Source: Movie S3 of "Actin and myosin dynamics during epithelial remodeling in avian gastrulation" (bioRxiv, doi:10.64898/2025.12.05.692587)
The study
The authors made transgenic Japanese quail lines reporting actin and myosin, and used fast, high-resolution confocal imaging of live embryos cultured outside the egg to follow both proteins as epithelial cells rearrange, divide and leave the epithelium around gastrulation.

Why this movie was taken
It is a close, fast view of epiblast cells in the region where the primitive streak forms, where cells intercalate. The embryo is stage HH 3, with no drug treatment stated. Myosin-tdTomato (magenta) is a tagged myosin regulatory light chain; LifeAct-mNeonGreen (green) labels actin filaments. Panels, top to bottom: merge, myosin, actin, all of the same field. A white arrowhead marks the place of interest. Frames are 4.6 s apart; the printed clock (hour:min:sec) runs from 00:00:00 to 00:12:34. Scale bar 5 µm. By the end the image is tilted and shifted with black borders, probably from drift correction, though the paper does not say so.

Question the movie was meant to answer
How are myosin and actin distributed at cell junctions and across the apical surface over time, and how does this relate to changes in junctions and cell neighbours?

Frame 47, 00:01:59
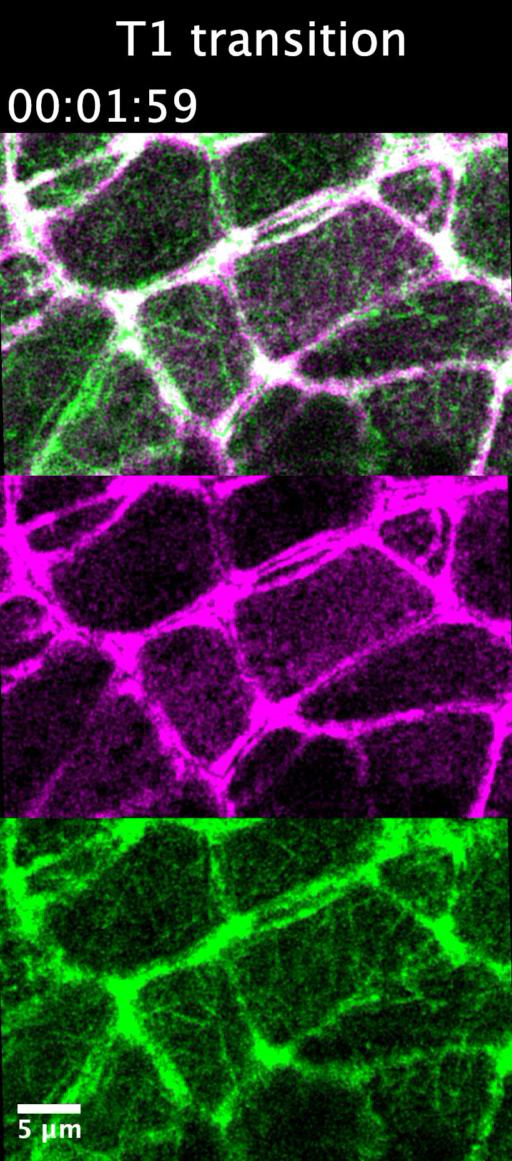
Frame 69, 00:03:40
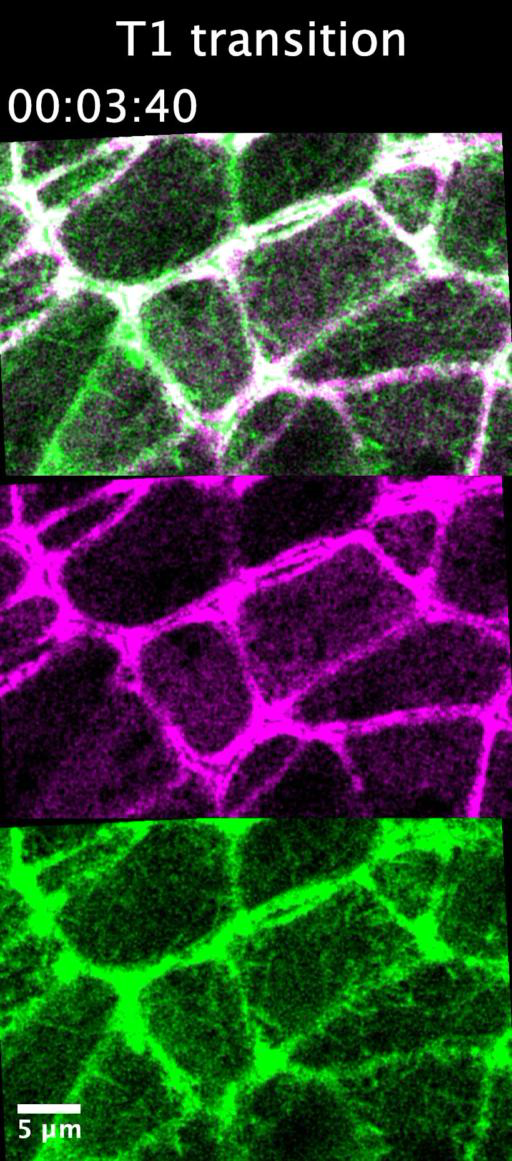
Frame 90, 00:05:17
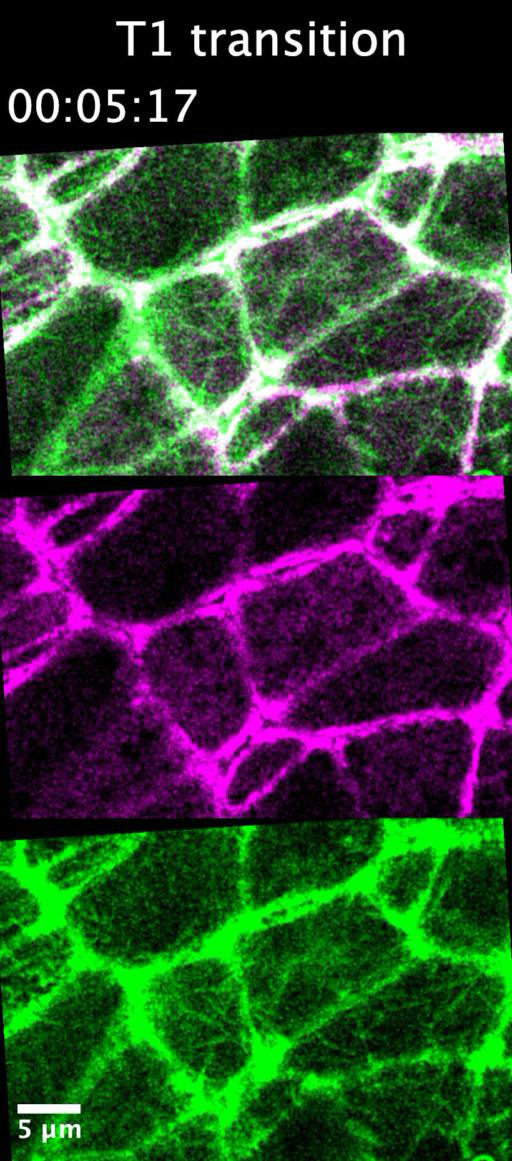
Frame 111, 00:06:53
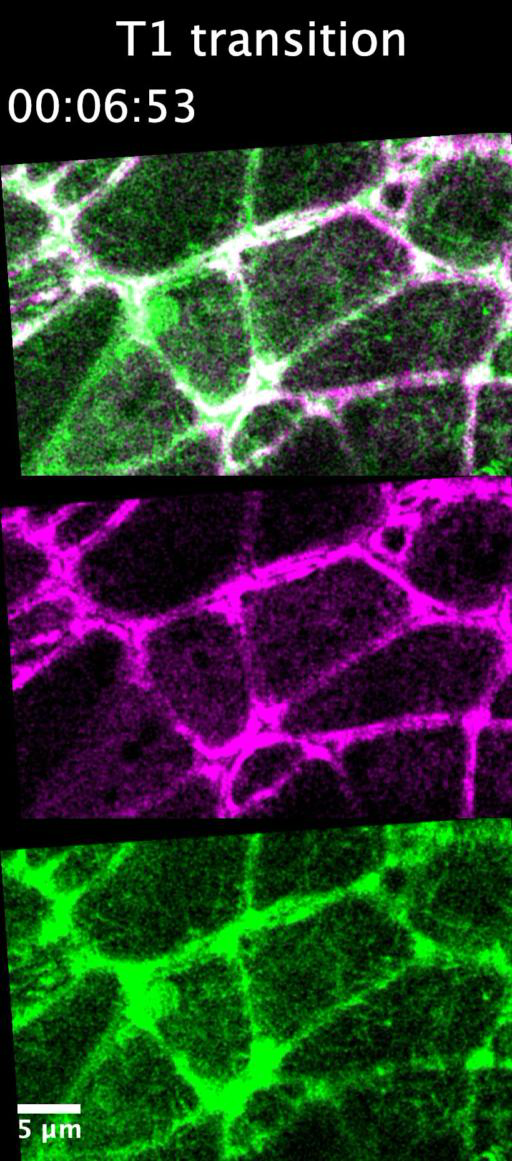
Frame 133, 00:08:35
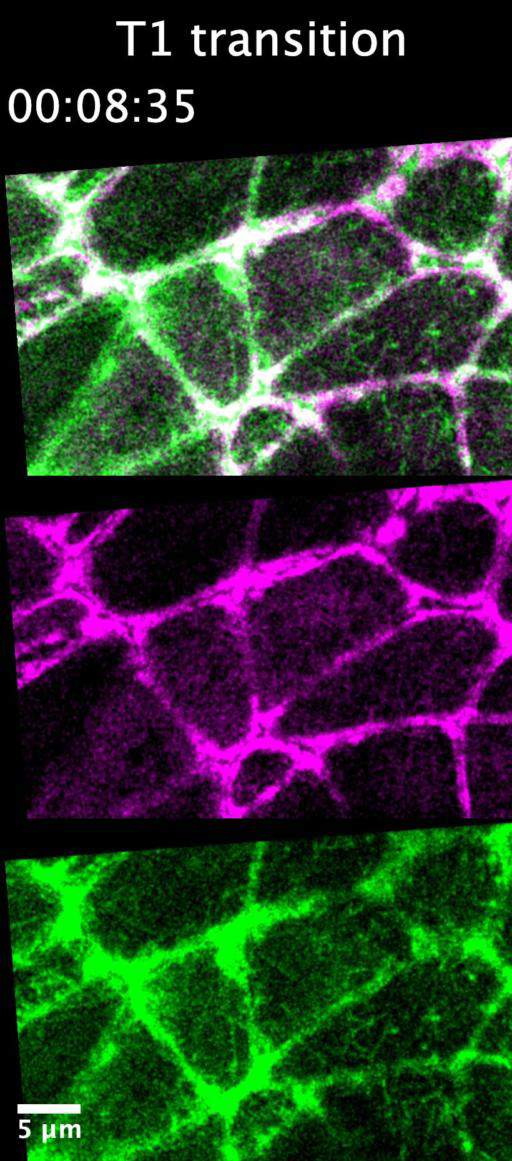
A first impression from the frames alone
The two neighbour exchanges lie at opposite ends of one long contact and have the same sense, as if two cell rows were sliding past each other. At one end the marked cell loses the cell beneath it, while the elongated cell probably gains the small left cell. At the other end the elongated cell is losing the rounded cell, and the marked cell is drawn toward the far cell. Both changes shift the elongated cell's row the same way relative to the marked cell's row. The notes treat the T1s as separate events. The pairing may mean that one shear, or tension carried along the shared contact, coordinates exchanges about 5-7 min apart. That link is inference: the second exchange is unfinished and overlapping belts hide the membranes.

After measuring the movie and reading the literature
Paired neighbour swaps fit the tissue flow's direction
In one patch of forming quail primitive streak, two cells shift about 3 µm along their shared border while one neighbour swap occurs at one end and another begins at the other; the general squeezing and stretching of the surrounding tissue predicts the direction and rough size of this shift, but not its exact amount, and a special link between the swaps is untested.

Cells converging on the primitive streak swap neighbours by shrinking one contact and opening another. The first reader saw two swaps at opposite ends of one long contact, between marked cell M and elongated cell E, and proposed that sliding or shared tension coordinates them.

What cannot be shown comes first. Force and cause are untestable here, and whether swaps at two ends share their sense more often than chance needs many contacts. The evidence is one contact in one movie, and the second swap is unfinished.

The geometry holds. At the lower end, two actin nodes 1.9 µm apart fuse near clock 1:40-2:05; at the upper end, nodes bounding the contact with rounded cell R become one near 10:44. Their sense is that of a shear, about 9 minutes apart. M slips along E by 2.6-3.1 µm by segmented centroids and 3.7 µm by tracked points.

The patch shortens by about 20% along one axis and lengthens by about 15% along the other, in line with the convergent extension the paper describes. An oblique contact in such flow is sheared. Points outside M and E predict 2.7 µm, and 2.6 µm with a wider margin. Over seven neighbour pairs the prediction has the right sign in 6 and correlates at 0.89, but is within 1 µm in only 1. So the flow explains direction and rough size, not the amount. Two results point the other way: M-E slips about 1 µm more than predicted, and E against its lower neighbour slips not at all where 2.1 µm is predicted. The two methods of locating cells differ by 0.5-1.8 µm, so this excess is not secure.

Local events may set timing. Small cell T closes its apex from 15.4 to 3.2 µm2 in about 75 s before the upper contact shortens, and a new boundary divides or uncovers the cell below M around the first swap. That is order in one case. My first finding that slip began only then does not survive: tracked points show 1.4 µm before and 2.3 µm after frame 103.

In Movie S2, one of two checked contacts has a shear-sense pair and the other has one cell losing at both ends. No common sense is established.

The paper passages, three figures and supplement legends I read do not discuss paired swaps. Shear by oblique junction exchange is known in fly genitalia (PMC4682055), coordinated T1s in fly germ band (PMC11658770), and T1 chains in a model (PMC10284850).

Verdict: a real pair and real slip, most simply a case of convergent extension; coordination along the contact is neither shown nor excluded.

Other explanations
1. Localised slip or tension along M-E links both exchanges. About 20%. For: M-E slips more than predicted, E-B not at all, excess 1.0 µm. Against: the excess is no larger than tracking disagreement (point and segmented displacements differ by 0.5-1.8 µm in the four cells checked); four-way stages about 9 min apart; sense has only two outcomes. Rigid rows are unlikely: M also slips against U1 and S.

2. Independent local events. About 20%. For: K's boundary appears around the lower exchange; T closes from 15.4 to 3.2 µm2 between frames 95 and 111, then E-R shortens and M grows from about 90 to 121 µm2 (threshold 110). Against: order in one case only; tracked slip is already present before T closes (1.4 µm).

3. Artefact. About 5% for the slip as a whole. Rigid image rotation cannot make slip along the cells' own contact; two contour thresholds agree. Clipping (6.7% of myosin pixels, 3.5% of actin) and thick belts do blur exchange times; focus may explain K.

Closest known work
Nearest: PMC4682055 (opened at passages), fly genitalia. Contraction of oblique junctions gives repeated junction remodelling and 'perpetual shear motion'. Same: shear by oblique exchanges. Differs: left-right biased tissue; here one contact in an avian epithelium. Left as new: only this instance and its measured slip.

PMC11658770 (opened at passages), fly germ band: coordinated neighbouring T1s from alternating tension, active and passive T1s separated. Differs: tension inferred in many cells.

PMC10284850 (opened at passages), simulated monolayer: one T1 induces others nearby in chains. Differs: model.

PMC5997448 (opened at passages), fly hindgut: cell sliding with over 90% of junctions not remodelled. Differs: here junctions remodel.

PMC5516087 (abstract opening only): simulated waves of junctional remodelling. PMC7033729 (abstract opening only): oriented junctional tension in chick mesendoderm precursors.

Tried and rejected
Withdrawn: (a) slip almost all after frame 105, contradicted by tracked points; (b) that the surrounding flow predicts the exact slip, contradicted by 6 of 7 pairs differing by more than 1 µm. The agreement first seen (2.8 against 2.6-3.1 µm) mixed two methods; by points it is 2.7 against 3.7.

Corrected: 8 of 9 cells, not nine of ten, keep 97-100% of tracked points; Lp keeps 32% and was removed from the refit. First watershed leaked E into F, replaced in a check. Automatic T1 listing in S2 gave alternative pairings of the same event and needed hand merging; only two contacts checked by trace and eye are used. S6 too tightly cropped.

